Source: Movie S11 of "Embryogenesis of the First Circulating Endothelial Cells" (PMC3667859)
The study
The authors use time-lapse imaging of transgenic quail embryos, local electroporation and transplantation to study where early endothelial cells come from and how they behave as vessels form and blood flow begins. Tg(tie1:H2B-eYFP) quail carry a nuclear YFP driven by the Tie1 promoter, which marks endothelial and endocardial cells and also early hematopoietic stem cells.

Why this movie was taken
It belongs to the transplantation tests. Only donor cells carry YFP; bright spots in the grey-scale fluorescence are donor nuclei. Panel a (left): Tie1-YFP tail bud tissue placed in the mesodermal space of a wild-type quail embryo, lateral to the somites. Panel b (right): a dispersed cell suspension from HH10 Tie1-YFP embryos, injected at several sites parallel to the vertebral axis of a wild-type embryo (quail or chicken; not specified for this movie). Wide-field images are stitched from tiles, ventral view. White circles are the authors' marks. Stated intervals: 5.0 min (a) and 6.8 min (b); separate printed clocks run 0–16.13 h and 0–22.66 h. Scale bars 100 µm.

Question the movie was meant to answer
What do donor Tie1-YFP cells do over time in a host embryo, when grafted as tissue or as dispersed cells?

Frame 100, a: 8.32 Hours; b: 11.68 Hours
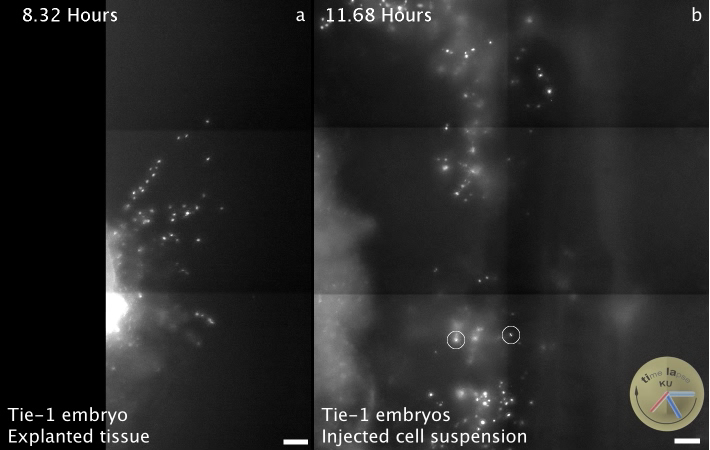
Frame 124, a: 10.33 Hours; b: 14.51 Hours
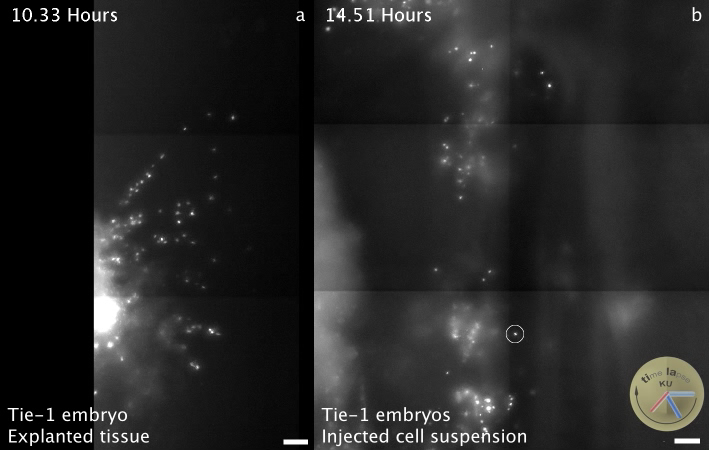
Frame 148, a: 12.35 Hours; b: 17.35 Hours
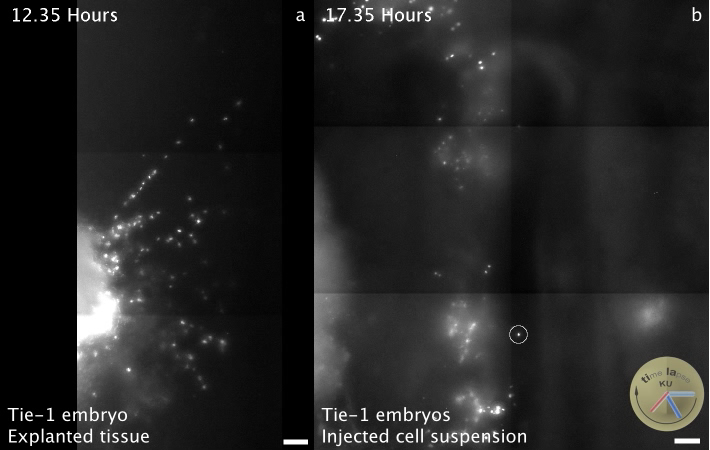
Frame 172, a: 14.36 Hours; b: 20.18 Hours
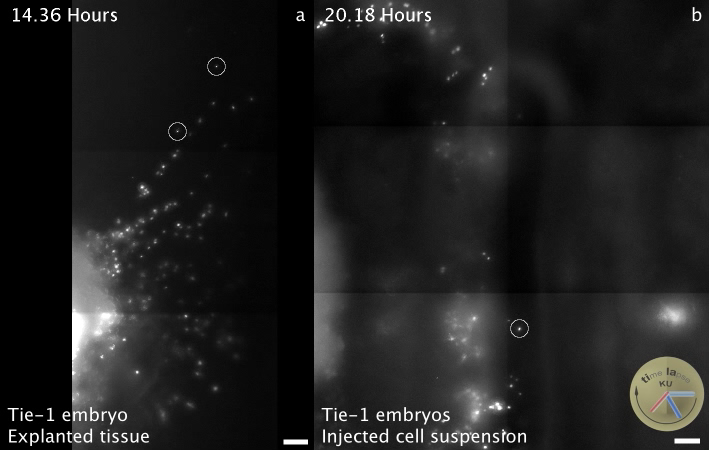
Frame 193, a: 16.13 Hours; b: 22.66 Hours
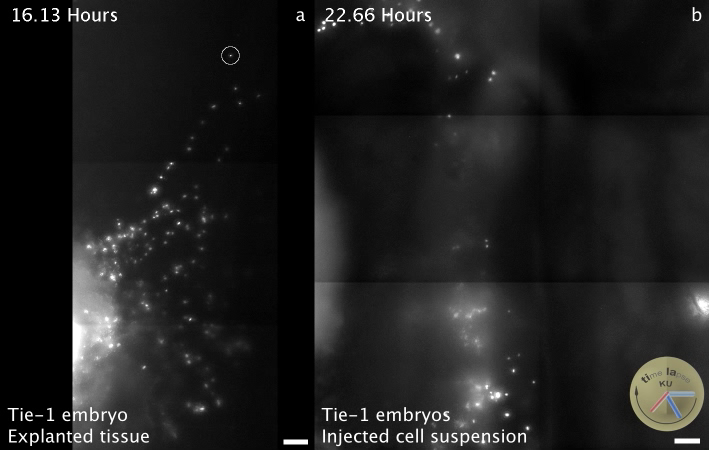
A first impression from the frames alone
A compact group of donor nuclei appears almost at once at one spot. Seen: in frame 165 a few nuclei lie at this position; by frame 171 there is a tight group of roughly five or more bright ones. The full-rate notes place the gain within one five-minute interval, with fluorescence about doubling. Division or crawling at the usual few micrometres per interval is too slow. Inference: several cells, or a detached multicellular piece, arrived together and lodged, perhaps at a vessel branch or narrowing. Alternatives are a tissue fold bringing cells into focus or emerging blood-like cells, since Tie1 also marks hematopoietic stem cells.

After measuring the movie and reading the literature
Drifting donor cells land beside a settled group
In one event, a very bright donor spot and a second that soon left appeared within five minutes about 35 µm or more from three donor cells already there; the bright one then drew together with them over 20 minutes, which fits cells carried in by host blood flow, as the authors' own circles already suggest.

Untested first: no flow, vessel-wall or raw focal-plane data exist here, so lodging in the same vessel cannot be shown, and no other movie was shown to repeat it (0 of 5).

A piece of Tie1-YFP tail bud sits at the left of panel a, and donor nuclei stream from it into the host. The first reader saw a tight group of nuclei appear almost at once beside one stream. There is one genuine sudden event, smaller than reported, and the authors had already marked it.

About three nuclei were in place before, bunched out of the stream in frames 157-163. Between frames 167 and 168 a very bright spot and a fainter companion appear, the bright one about 35 µm from the nearest earlier nucleus. Their patch was near background in 165-167 and gave 6124 units in 169. The companion had left by 171. The bright spot held its flux over 169-179 and drew level with the residents over about four frames. The five-nucleus group is therefore residents plus an arrival, assembled over some 20 minutes. The surge in 168 is mostly drawn circles; local gain is 1.67-fold at 169 and about 1.3-fold later.

Defocus fits poorly: no spread flux beforehand, ordinary spot width, flat control box. Division and crawling fit poorly with distance. Transport by flow fits best. A bright blob at the graft edge, about 290 µm away, dropped in the same interval by roughly what was gained. But it had swung by thousands before with no arrival, so it is only a possible source.

Several measurements weaken the case. A sliding-box null nearly reached the same change (4645 against 4763). A step detector ranked two unchecked steps in this panel above it. The nearest-neighbour table was unusable.

The source paper covers most of this. Circles mark the blob, a faint object, the new spots and the group in frames 166-168; the legend says such circles mark rapidly displaced or circulating cells. Figure 7a points an arrow at this very group as a colonised vessel element. The text describes one-interval jumps, stop-and-go clusters and trapping at bottlenecks. It does not say that this group gained a member by arrival. With one event and no flow data, interest is low. Raw planes and brightfield from 13.9-14.2 h would help decide between capture and overlap.

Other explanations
1. Overlap in projection, arrival in another layer: about 25-30%, not excluded.
2. Fold or focus change: about 7%. Against it: no spread flux in a 9 px circle at 161-167, ordinary spot width (rms 1.56 px against 1.52 for a neighbour), control box flat. Methods: 7-9 planes 10 µm apart, composite from algorithm-selected planes, so a plane switch would need raw stacks to exclude.
3. Crawling or a short flow-driven hop from the resident group: about 7%. 35 µm in 5 min is about 7 µm/min against about 1.1 µm/min afterwards; resident flux did not fall (5197 in 167, 5397 in 169). The paper itself describes 20-50 µm jumps, which would fit a hop.
4. Division of residents: under 5%; residents remain and the new spots are about 35 µm or more off.
5. Blood-lineage cells: their identity cannot be told here. Budding in place about 5%, needing sudden YFP. The paper reports strong-YFP cells QH1 positive and few CD41 positive, in other samples.
6. Annotation artefact: explains most of the apparent jump in 164 and 168, not the spots in 169-173, which carry no circle there.

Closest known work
Nearest: PMC3667859 (source, opened): same behaviour, same objects circled, same group arrowed. Left as new: only the measurement of this one arrival and that the arrowed group was mostly already there.
PMC3195083 (opened, passages): quail-chick chimeras with circulating endothelial cells found in host vessels or interstitium; fixed tissue, later stages, no live arrest.
PMC2939056 (opened, passages): live Tie1-YFP quail vessel formation; no graft or lodging event in the passages read.

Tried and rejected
Fixed-box sum including frame 168: most of the rise is drawn circles. Sliding-box null, two-frame lag: target 4763, null maximum 4645 of 2904 overlapping boxes (frames 150-163), so only just beyond it and not independent. Nearest-neighbour jump table: 99th percentile 138 µm because of detection dropouts and circle pixels, so it cannot support a jump. A step detector returned nothing; a lighter one ranked this event third in panel a, behind two unchecked steps, and found more and larger steps in S11b and S9. Blob-to-group light budget: suggestive only, because the blob fluctuates. S1 first viewed at the wrong time, then at the circled frames.

